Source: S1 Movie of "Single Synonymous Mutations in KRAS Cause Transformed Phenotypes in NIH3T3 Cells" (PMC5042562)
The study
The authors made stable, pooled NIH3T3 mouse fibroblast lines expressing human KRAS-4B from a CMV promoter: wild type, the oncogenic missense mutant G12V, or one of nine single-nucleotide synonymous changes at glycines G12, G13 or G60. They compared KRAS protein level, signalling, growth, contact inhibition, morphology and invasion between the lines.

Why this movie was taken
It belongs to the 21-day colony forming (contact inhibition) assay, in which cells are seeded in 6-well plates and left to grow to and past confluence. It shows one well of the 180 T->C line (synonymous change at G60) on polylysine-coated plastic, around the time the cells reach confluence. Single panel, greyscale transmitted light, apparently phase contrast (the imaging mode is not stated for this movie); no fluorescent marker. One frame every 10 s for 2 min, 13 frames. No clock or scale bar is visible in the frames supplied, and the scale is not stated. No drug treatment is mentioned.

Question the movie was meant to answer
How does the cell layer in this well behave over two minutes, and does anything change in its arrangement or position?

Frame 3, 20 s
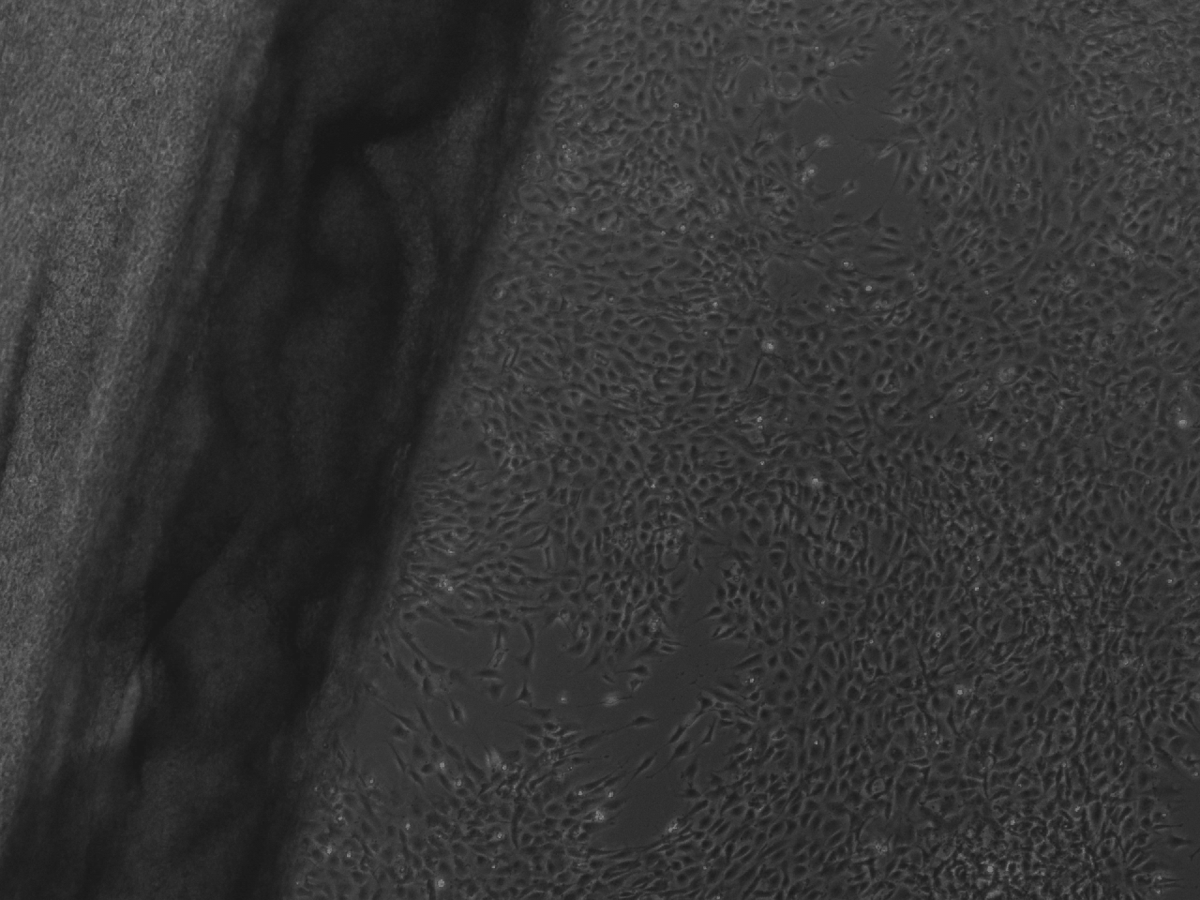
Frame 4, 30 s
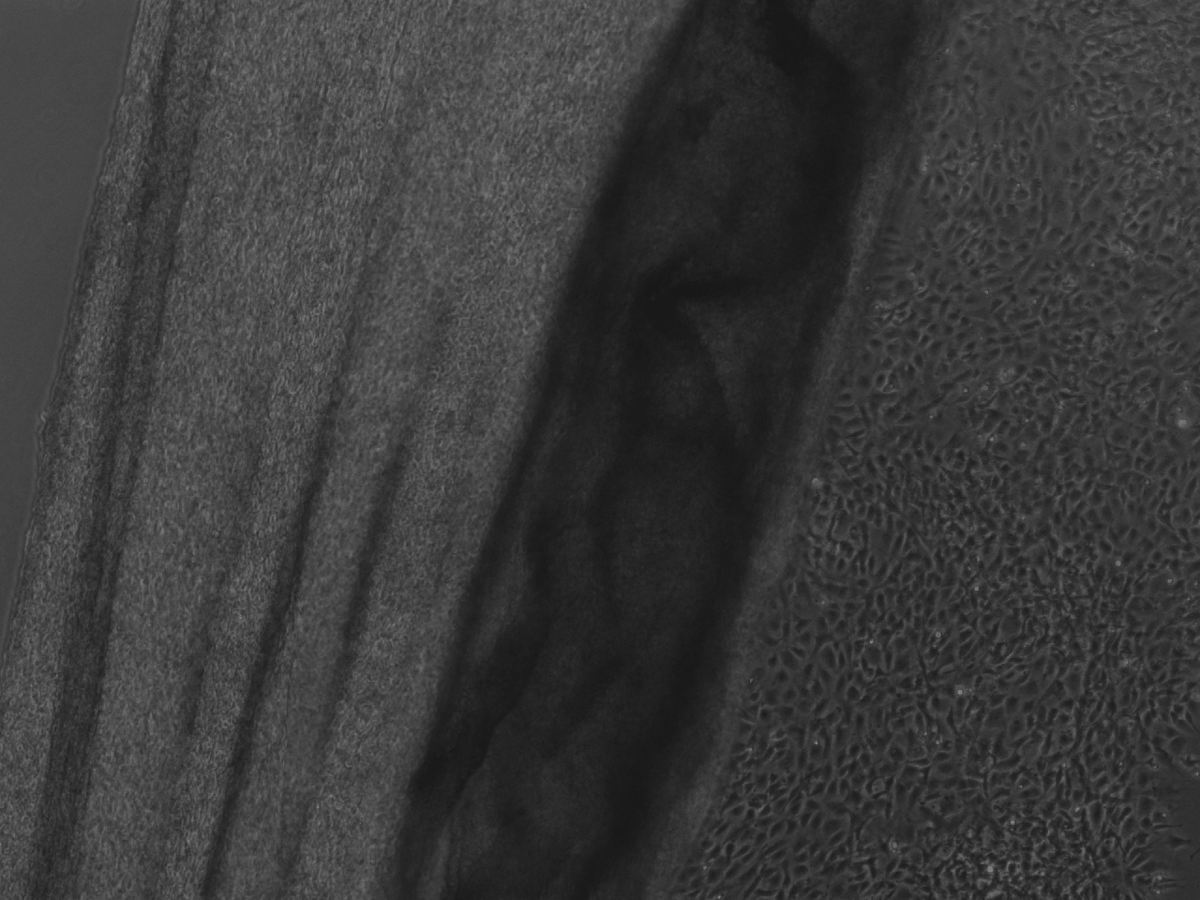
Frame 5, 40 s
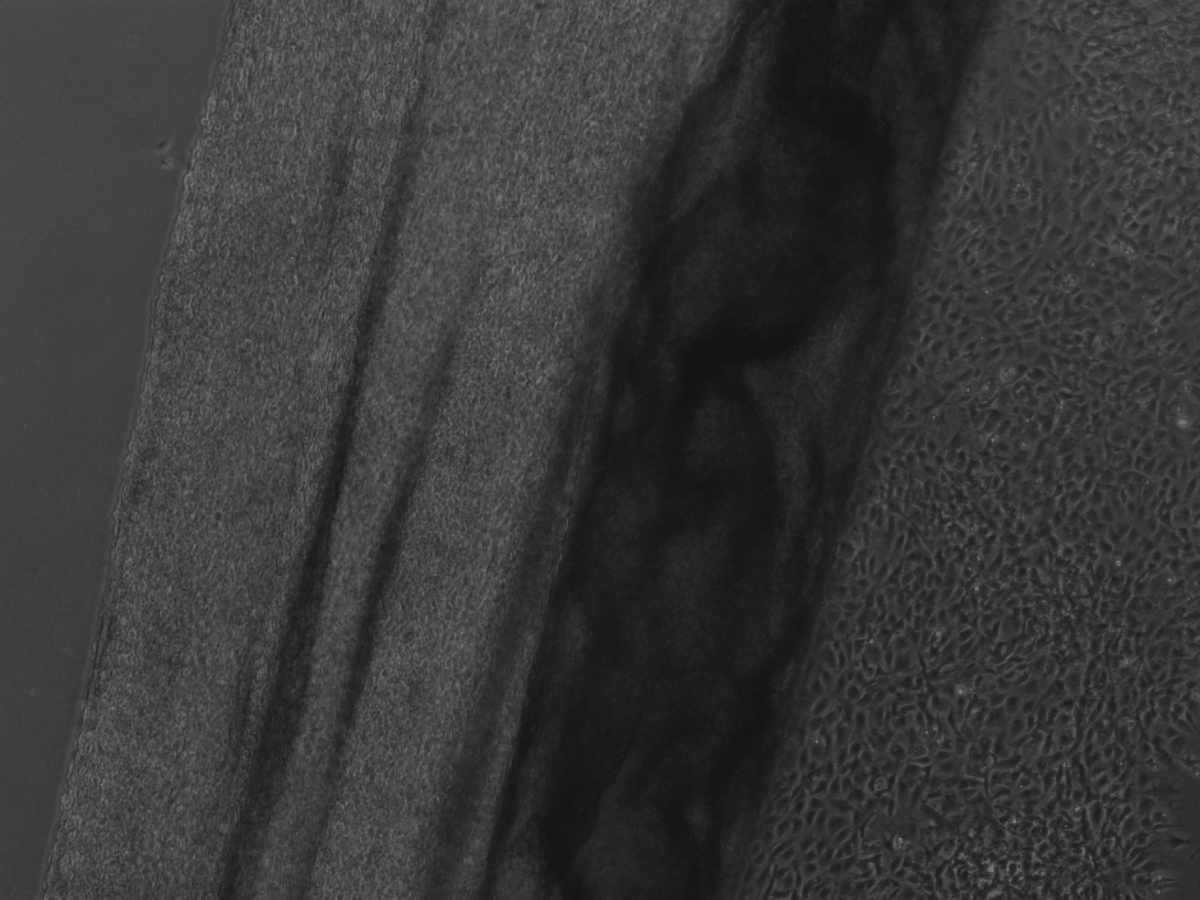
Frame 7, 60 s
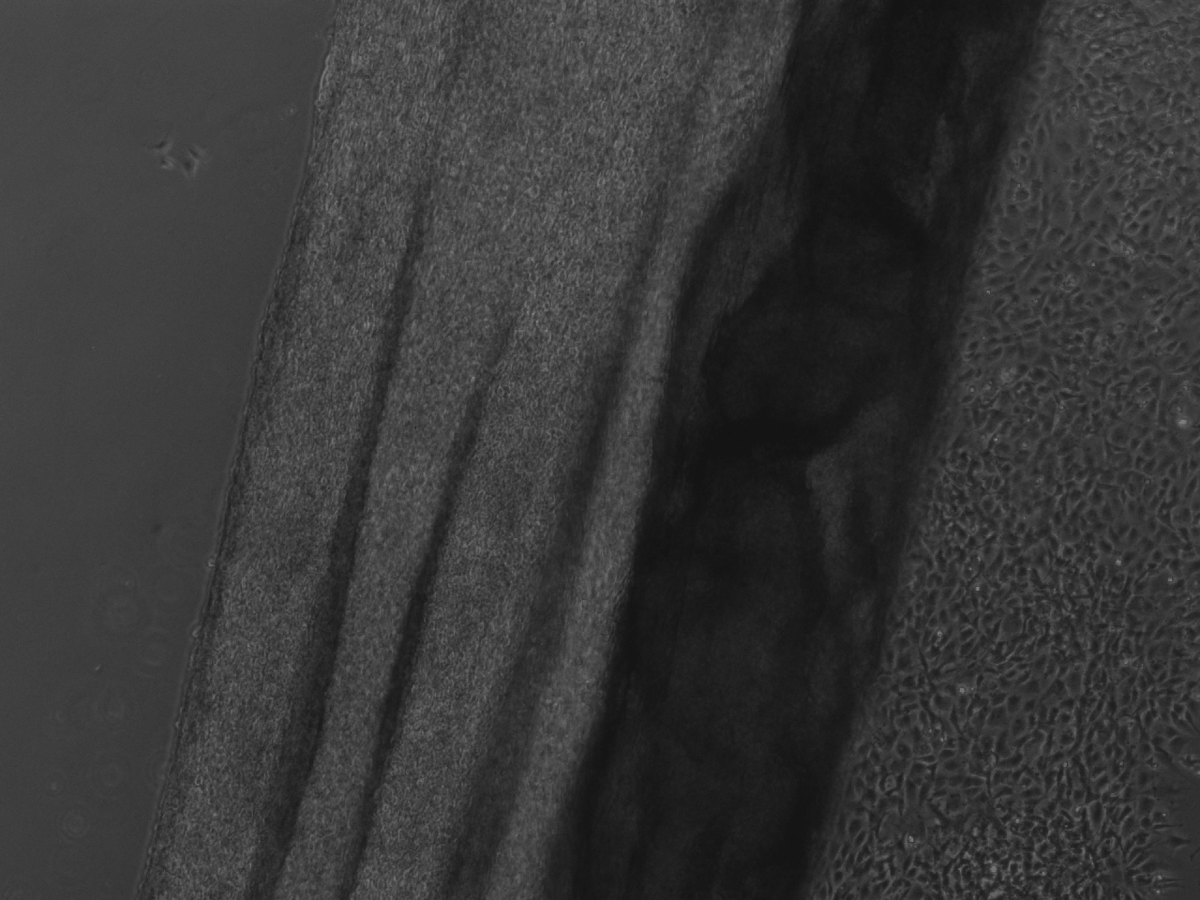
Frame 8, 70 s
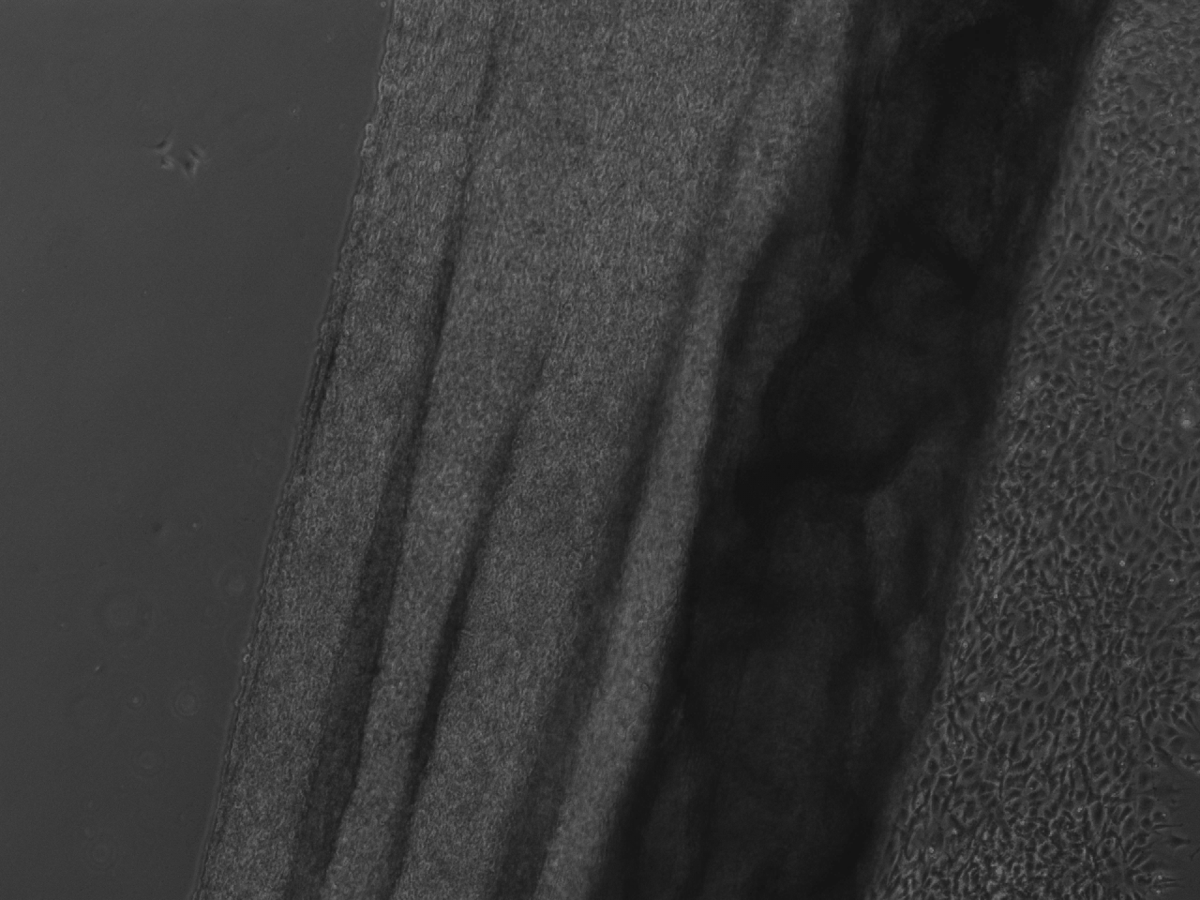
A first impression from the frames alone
Most of the pale sheet probably came from outside the field, so it is not the local layer after contraction. Seen: at 10 s only the thick band is in view. By 20 s pale sheet fills the space behind it, and by 30 s the pale sheet is about twice the band's width with a free trailing edge. It then keeps nearly the same length while the front crosses new cells. The attached layer has bare patches several cells wide, but no comparable holes appear in the pale sheet. Inference: the sheet entered largely intact from a denser, hole-free region, and the local cells went somewhere else (into the band, under the sheet, or along it). This weakens the note that its finer grain shows the local cells shortening. Compression closing the holes, or overlap with a second layer, could also explain their absence.

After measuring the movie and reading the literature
Floating sheet mostly entered from outside the view
As a fibroblast layer peels off its dish, most of the pale sheet behind the peeling front had probably slid in, already loose, from outside the view, though the sheet later shifted inside itself and some of it seems to have come out of the folded band.

A confluent fibroblast layer comes off its dish in one well. A dark folded band sweeps rightward over attached cells, followed by a pale sheet with a free edge and then nearly bare plastic. The camera is still.

Two cautions come first. No cell was followed from the attached layer, so where local cells went is untested. And the sheet is not rigid throughout: in frames 4-6 its texture moved +6 and then -33 px (16 of 56 and 23 of 53 tiles) while its edge moved about +78 and +38 px. Some sheet, about a fifth of its width, therefore seems to have come out of the band then. Nearly constant length cannot be read as the same material.

The first reader's observation holds. The sheet enters between frames 2 and 4, and its mean length goes from 478 to 396 and back to 434 px without growing as new cells are taken up. Gaps fill 5.5% of the attached layer by the texture measure and at most 0.6% of the sheet in five frames. Simple twofold shrinkage would not hide them from the finer detector, though it does from the coarser one; closure or a doubled sheet remain possible.

The inference that most of the sheet came from outside is probable for its first appearance. Five of five large windows in frame 3 reappear in frame 4 with a shared shift of about 355 px, against 0 of 20 mirrored or rotated controls at that shift. Small tiles agree in only 3-4 of 16, and a restricted search barely beats its null. On that shift, 46-89% of the frame 4 sheet, over five rows, lay left of the field 10 s earlier, and its free edge was not yet in view. Attached cells were still or nudged rightward before the front arrived. The untraced part, and material later paid out from the band, could include local cells. The 'denser' source region was not seen.

A minority fate is seen: 4 of 8 leftover objects match cells that stood in gaps at 0 s, in the same place; the other 4, smaller, do not. Why they stayed is untested. A search for cells beneath the sheet failed its control.

The source paper reports the release and S3 Fig shows the folded floating sheet; it does not discuss this motion in the text read. Spontaneous peeling, shrinkage, folding and few leftover cells are known for NIH-3T3 on polylysine-treated PDMS. The finding is a fair caution against reading the fine grain as local contraction, and otherwise ordinary.

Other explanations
(a) Pale sheet is the local layer after contraction. For: frame 4 sheet plus band (about 774 px) equals the distance swept in frames 1-4 (about 769 px); band material seems to pay out into the sheet in frames 4-6; one leftward move is seen. Against: the frame 3-4 shift and the free edge still outside in frame 3. Likelihood for most of the frame 4 sheet 0.12; a local minority, 0.4.
(b) Compression closed the holes. Simple twofold shrinkage leaves holes with one detector and loses them with the other; active closure untested. Holes are clustered, so their absence alone is weak evidence. Likelihood as a contributor 0.3.
(c) Overlap or a doubled sheet. Not excluded, and strengthened: in frames 4-6 texture and trailing edge move differently, as a folded or curling sheet would. Likelihood for a substantial part 0.35.
(d) Local cells stay under the sheet. The search beneath (68 windows, mean z 0.07) is void because its control failed: islands known to be there were not detected (z -2.0 to 1.8). Substrate exposed behind the sheet is nearly bare, so not their main fate unless the sheet drags them off, 0.1.
(e) Export along the band. Tangential motion of about 26-80 px per frame makes this plausible alongside uptake, 0.4.
(f) Stage motion or splice. Excluded by static attached cells and islands.

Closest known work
PMC13274700 (opened), nearest: NIH-3T3 at very high density on poly-D-lysine-treated PDMS tend to peel off spontaneously from the edges as a skin of cells and matrix; shaking or medium change triggers it, very few cells remain, sheets shrink to about 0.66-0.70 of length on plain PDMS and some roll or fold. Same: cell line, polylysine, peeling in minutes, folding, few cells left. Differs: PDMS, scalpel-started, no KRAS construct mentioned in the passages read. Left as new: only the tracing of one sheet to outside one field, and leftover cell groups lying in prior gaps.
PMC8046983 (opened): human MSC sheets released by cooling contract 2.4-fold in diameter. Same: contraction on release. Differs: cells, trigger, no peeling front.
PMC3724772 and PMC3599259 (search results only): fibroblast monolayer contraction; keratinocyte sheet contraction.
PMC5042562 (source, opened): reports the release only.

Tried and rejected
Near-rigid sheet motion throughout: rejected for frames 4-6, and in 11-12 the interior moved faster than the edge (+112 against +87; 16 of 49 tiles). Cells beneath the sheet: control failed. Frame 1 patches in the sheet: best 0.329 against mirrored null 0.326, so not found, but contraction would defeat the match. Band optical density: rise of 175 to 212 is mostly explained by background falling 65.5 to 58.8. Frame 1-2 and 2-3 matching: ambiguous. Small-tile matching of frames 3-4: weak. Grain as density: scale-dependent. A check returned nothing.

